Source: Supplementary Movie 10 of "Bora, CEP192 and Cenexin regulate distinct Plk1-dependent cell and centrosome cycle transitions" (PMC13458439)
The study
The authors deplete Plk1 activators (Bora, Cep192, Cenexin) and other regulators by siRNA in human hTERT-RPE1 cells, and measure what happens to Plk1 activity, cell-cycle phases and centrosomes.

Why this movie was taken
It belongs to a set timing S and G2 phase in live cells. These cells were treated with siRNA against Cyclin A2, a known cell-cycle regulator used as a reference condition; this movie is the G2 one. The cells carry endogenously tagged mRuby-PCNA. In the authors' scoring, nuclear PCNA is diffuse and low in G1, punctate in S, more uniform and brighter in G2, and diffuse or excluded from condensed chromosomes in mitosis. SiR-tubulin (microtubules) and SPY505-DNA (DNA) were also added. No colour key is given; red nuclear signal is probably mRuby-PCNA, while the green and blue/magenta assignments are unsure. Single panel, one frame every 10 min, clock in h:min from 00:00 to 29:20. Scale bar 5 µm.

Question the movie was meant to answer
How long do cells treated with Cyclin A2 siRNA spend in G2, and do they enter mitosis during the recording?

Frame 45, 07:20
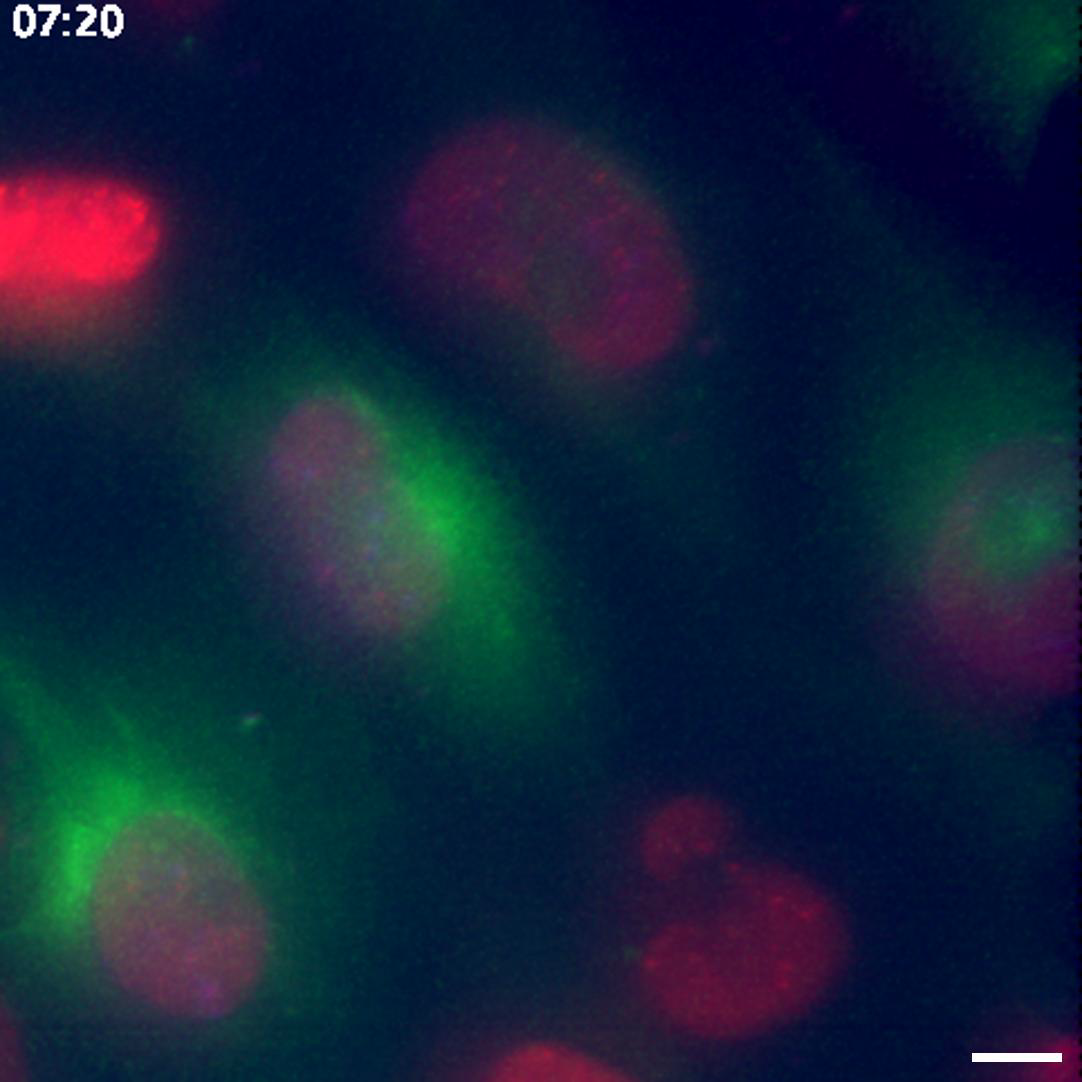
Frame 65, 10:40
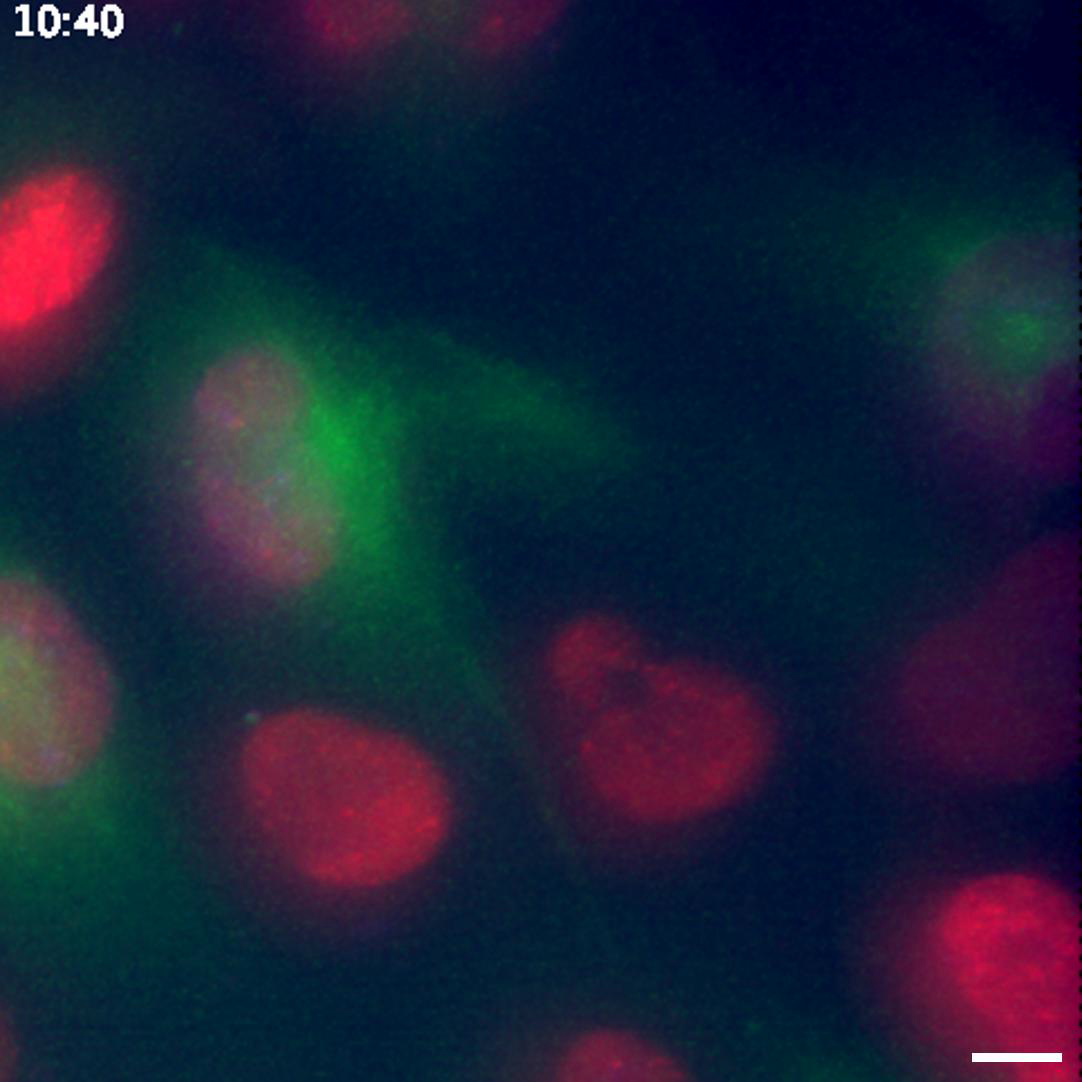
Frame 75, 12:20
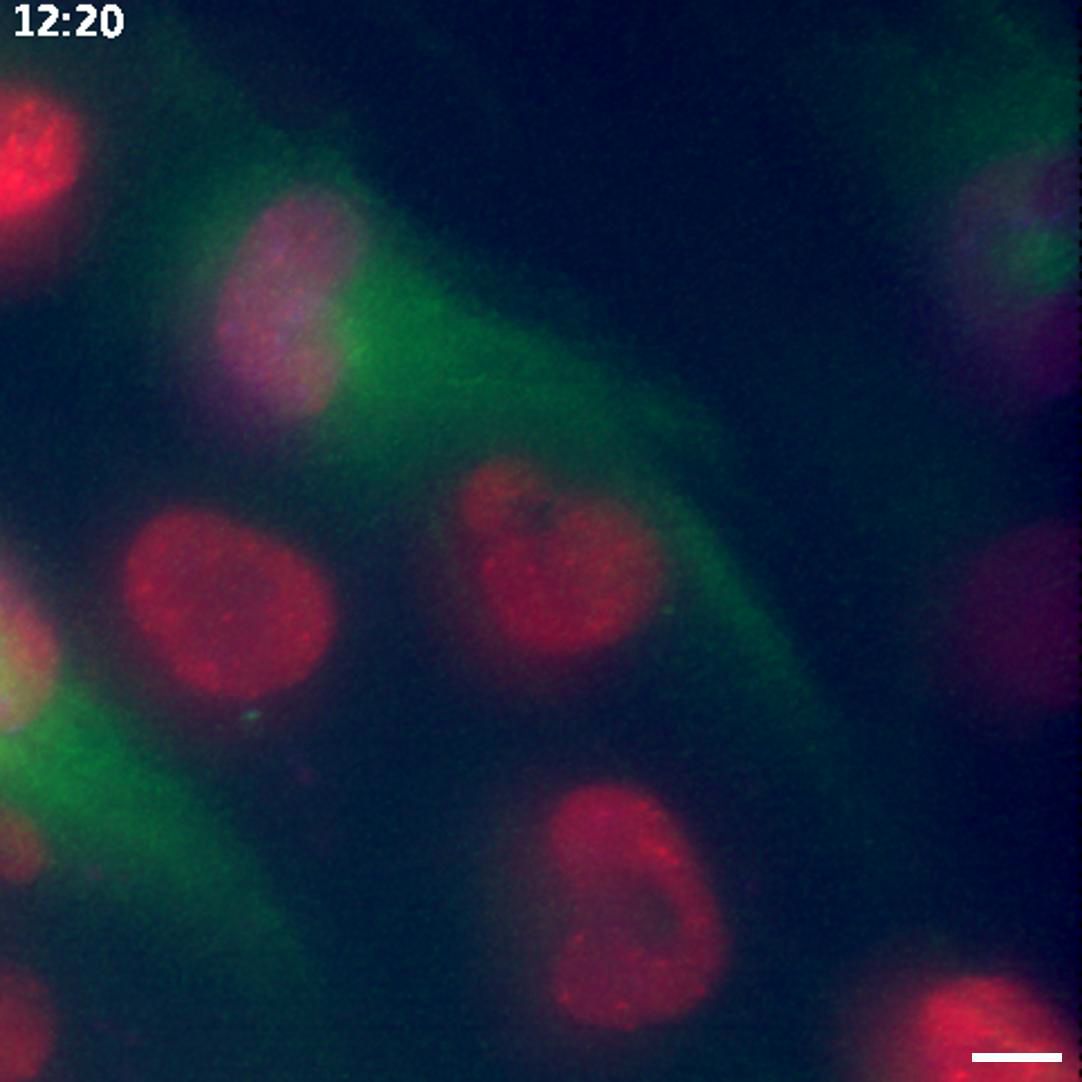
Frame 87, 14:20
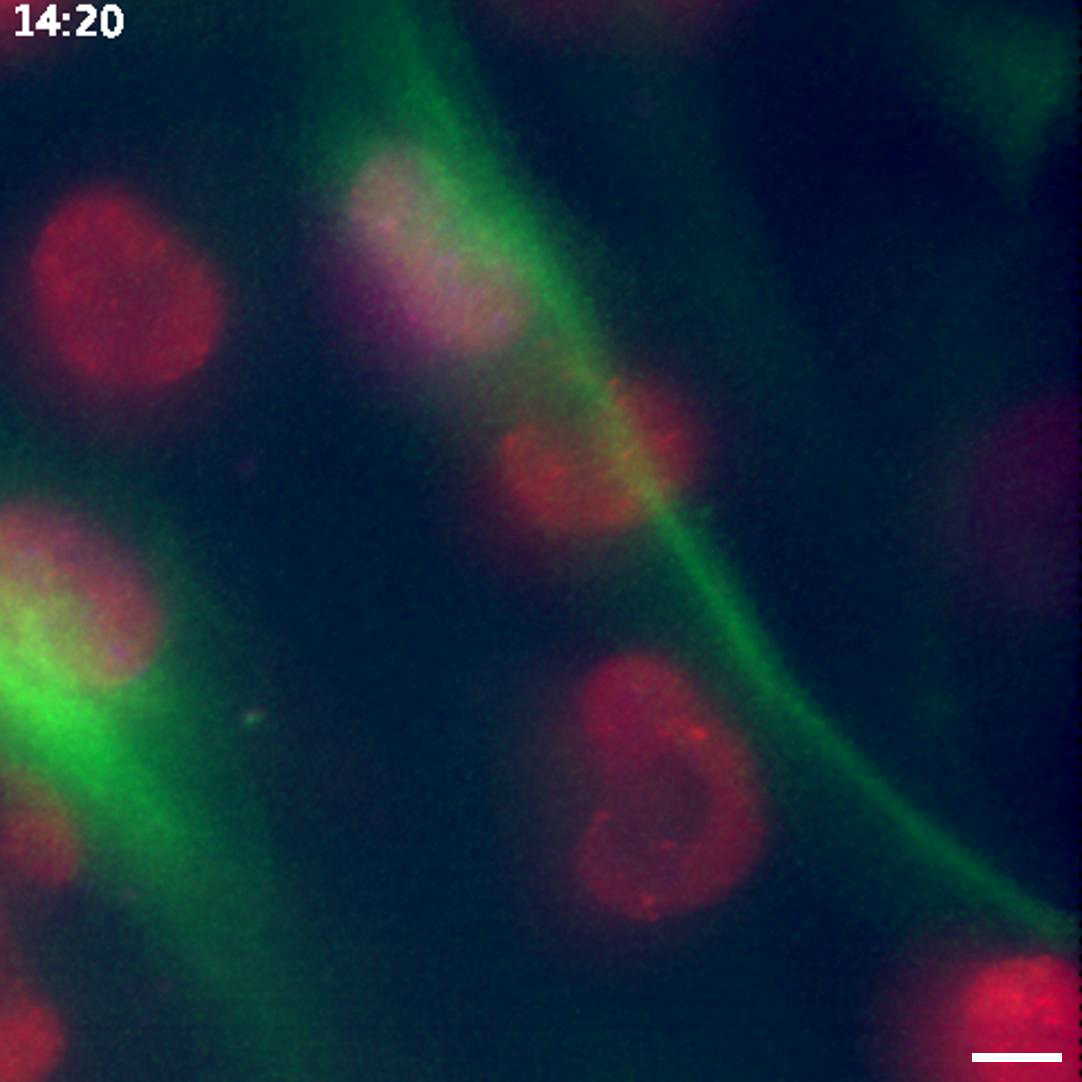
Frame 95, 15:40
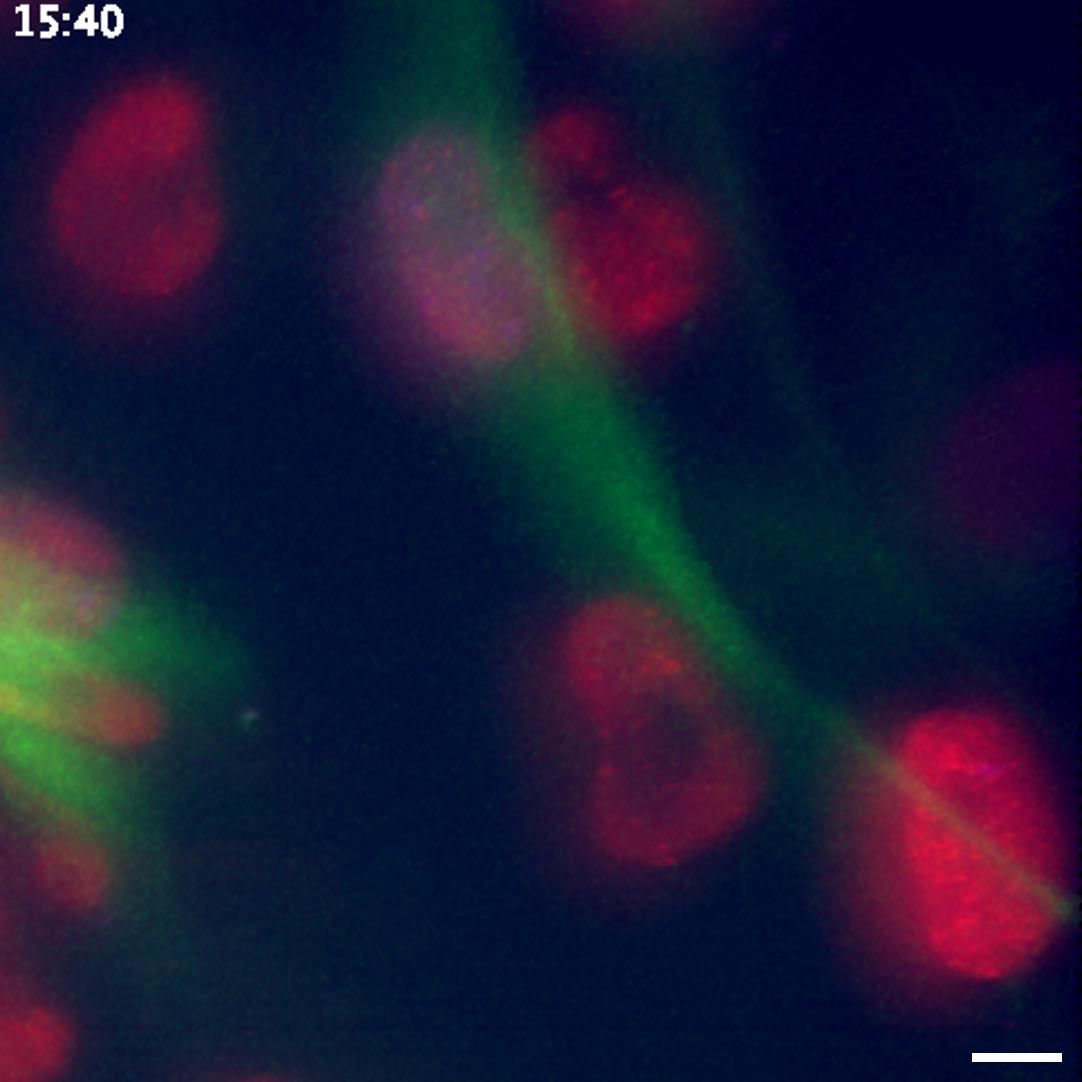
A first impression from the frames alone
A motile, polarizing cell that may leave G2 silently instead of waiting in it. The frames show no condensation, rounding or spindle for at least 24 h 10 min after about 05:10, while the cell makes several complete migration steps. The earlier measurement in the notes has PCNA relative to DNA dye rising by about a third to 12:00 and returning near its starting level by 29:20. From established knowledge, p21-driven premature APC/C activation can send G2 cells into a 4N G1-like state. A rise followed by a fall would suit such an exit, but dye loading, bleaching and glare from the bright neighbour could produce it too. This is inference from one cell.

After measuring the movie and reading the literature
Long G2 arrest confirmed; silent exit not shown
One human cell treated to remove Cyclin A2 moves about for a day without dividing, as its authors report, but its replication-protein signal is too affected by neighbours, nuclear shape and display changes to show whether it has quietly left G2.

Cyclin A2 helps cells finish DNA replication and is needed to start mitosis. One cell treated with Cyclin A2 siRNA loses its strong late-replication PCNA spots by about 05:00 and is followed to 29:20. Is it waiting in G2, or has it slipped out? The tests that would decide this (Cyclin B1, APC/C or CDK2 reporters, p21, DNA content, longer follow-up) cannot be run on this movie, so the answer stays open.

What is seen, in 1 of 1 cell: no mitosis. I tracked the nucleus in 177 of 177 frames. Its DNA signal never jumps after 05:10, while the same channel rises from 133 to 213 in one step when the control cell divides. The cell travels roughly 103 um. A weaker PCNA spot returns at about 09:10-10:30, so the start of G2 is not sharp.

What is not established is the exit signal. The PCNA-to-DNA ratio has two humps. The first coincides with the smallest nuclear area; the second with a saturated neighbour nearby. The trace follows other nuclei in time (correlation 0.76), and about 8 of 12 late neighbour tracks also fall. These are likely contributors, not a full account. This cell's rise is larger than the field's (61 to 114 against 57 to 77), it stays high at 20-22 h when the others have dropped, and both humps remain in the half furthest from neighbours. Whether PCNA ends below its early-G2 level depends on the correction: ratio about 9% lower, PCNA alone equal or higher.

The siBora movie offers one counterexample: the cell migrates and loses 65% of its diffuse PCNA, yet the authors show it condensing at 16:50. Identity across its last jump is inferred, and siControl shows no such fall. It still suggests that falling PCNA and movement are not specific for exit.

The source reports the real finding: 95% of Cyclin A2-depleted cells failed to enter mitosis during imaging, and this very cell is in Fig. 3D. I found no discussion of silent exit.

The idea is anticipated. The nearest paper, PMC7265243, blocks mitotic entry by removing cyclin A2 in mRuby-PCNA RPE-1 cells and sees over-replication after siRNA. CDK2 inhibition sends RPE1 G2 cells to a G1-like state, and gradual PCNA loss marks quiescence.

My judgement: a published long arrest with an ambiguous intensity trace. Silent exit is possible at about 25%, resting almost wholly on prior literature.

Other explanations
1. Sustained true G2 arrest, about 60%. For: acute Cyclin A2 loss in G2 blocks mitotic entry in RPE-1, and Wee1 inhibition or B55 depletion can overcome it (PMC7265243). Against: nothing direct; untested here.
2. Silent exit to a 4N G1/G0-like state, about 25%, almost wholly from prior knowledge. For: CDK2 inhibition suffices for G2-to-G1 collapse in RPE1 (PMC12316910); mRuby-PCNA loss marks exit in RPE-1 (PMC5464964); the late PCNA fall is in the right direction. Against: no consistent net fall from early G2, two humps rather than a monotonic decline, and no exit reporter.
3. Incomplete or slow S phase, about 10%. For: the focus at 09:10-10:30, and gradual focus loss after Cyclin A2 siRNA in U2OS (PMC7812317). Against: no sustained foci afterwards.
4. Early endoreplication, about 5%. For: >4N RPE-1 cells after 72 h of Cyclin A2 siRNA. Against: no sustained new foci in this window.

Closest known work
Nearest, PMC7265243 (opened, passages): RPE-1 with mRuby-PCNA; cyclin A2 removed after PCNA foci disappear blocks mitotic entry; 72 h siRNA gives >4N cells, degron depletion gives 4N cells. Same cell type, marker and protein; differs in not reading PCNA decline as exit. What is left as new: nothing demonstrated, only the untested suggestion of silent exit in this cell.
PMC12316910 (opened, passages): RPE1 G2 cells collapse to a 4N G1-like state without mitosis through p21 and CDK2 inhibition. Same proposed fate; different trigger, proper reporters.
PMC10338338 (opened, passages): MCF-10A and other cells leave S/G2 to a 4N G0-like state as cyclin A2/CDK2 falls. Same logic; different trigger.
PMC7812317 (opened, passages): Cyclin A2 siRNA in U2OS with PCNA and a Plk1 sensor; gradual focus loss, low Plk1 activity, G2 arrest. Same depletion; no exit claim in passages read.
PMC5464964 (opened, passages): gradual mRuby-PCNA loss marks quiescence in RPE-1. Supports the reader's logic; there the decline is gradual over 48 h of serum starvation.
PMC5418196 (abstract only, not opened): residual Cdk activity, p21 and exit from G2 after damage.

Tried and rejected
Renewed PCNA foci at the end: none sustained. Condensation in this cell: none. Far half of the nucleus to remove glare: both humps remain, so glare alone was rejected as a full explanation. Field-wide change alone: rejected, because amplitudes differ. Compaction alone: rejected, about a 25% rise remains after multiplying by area. The first neighbour tracker returned nothing and was rewritten. The siBora tracker fails at frames 101-102 and those frames were judged by eye. siControl blue-channel areas before frame 26 caught overlaid text and were dropped. The brightness and offset step between frames 1 and 2 makes frame 1 unusable as baseline. A compact red body appearing at 29:00 lies away from this cell.

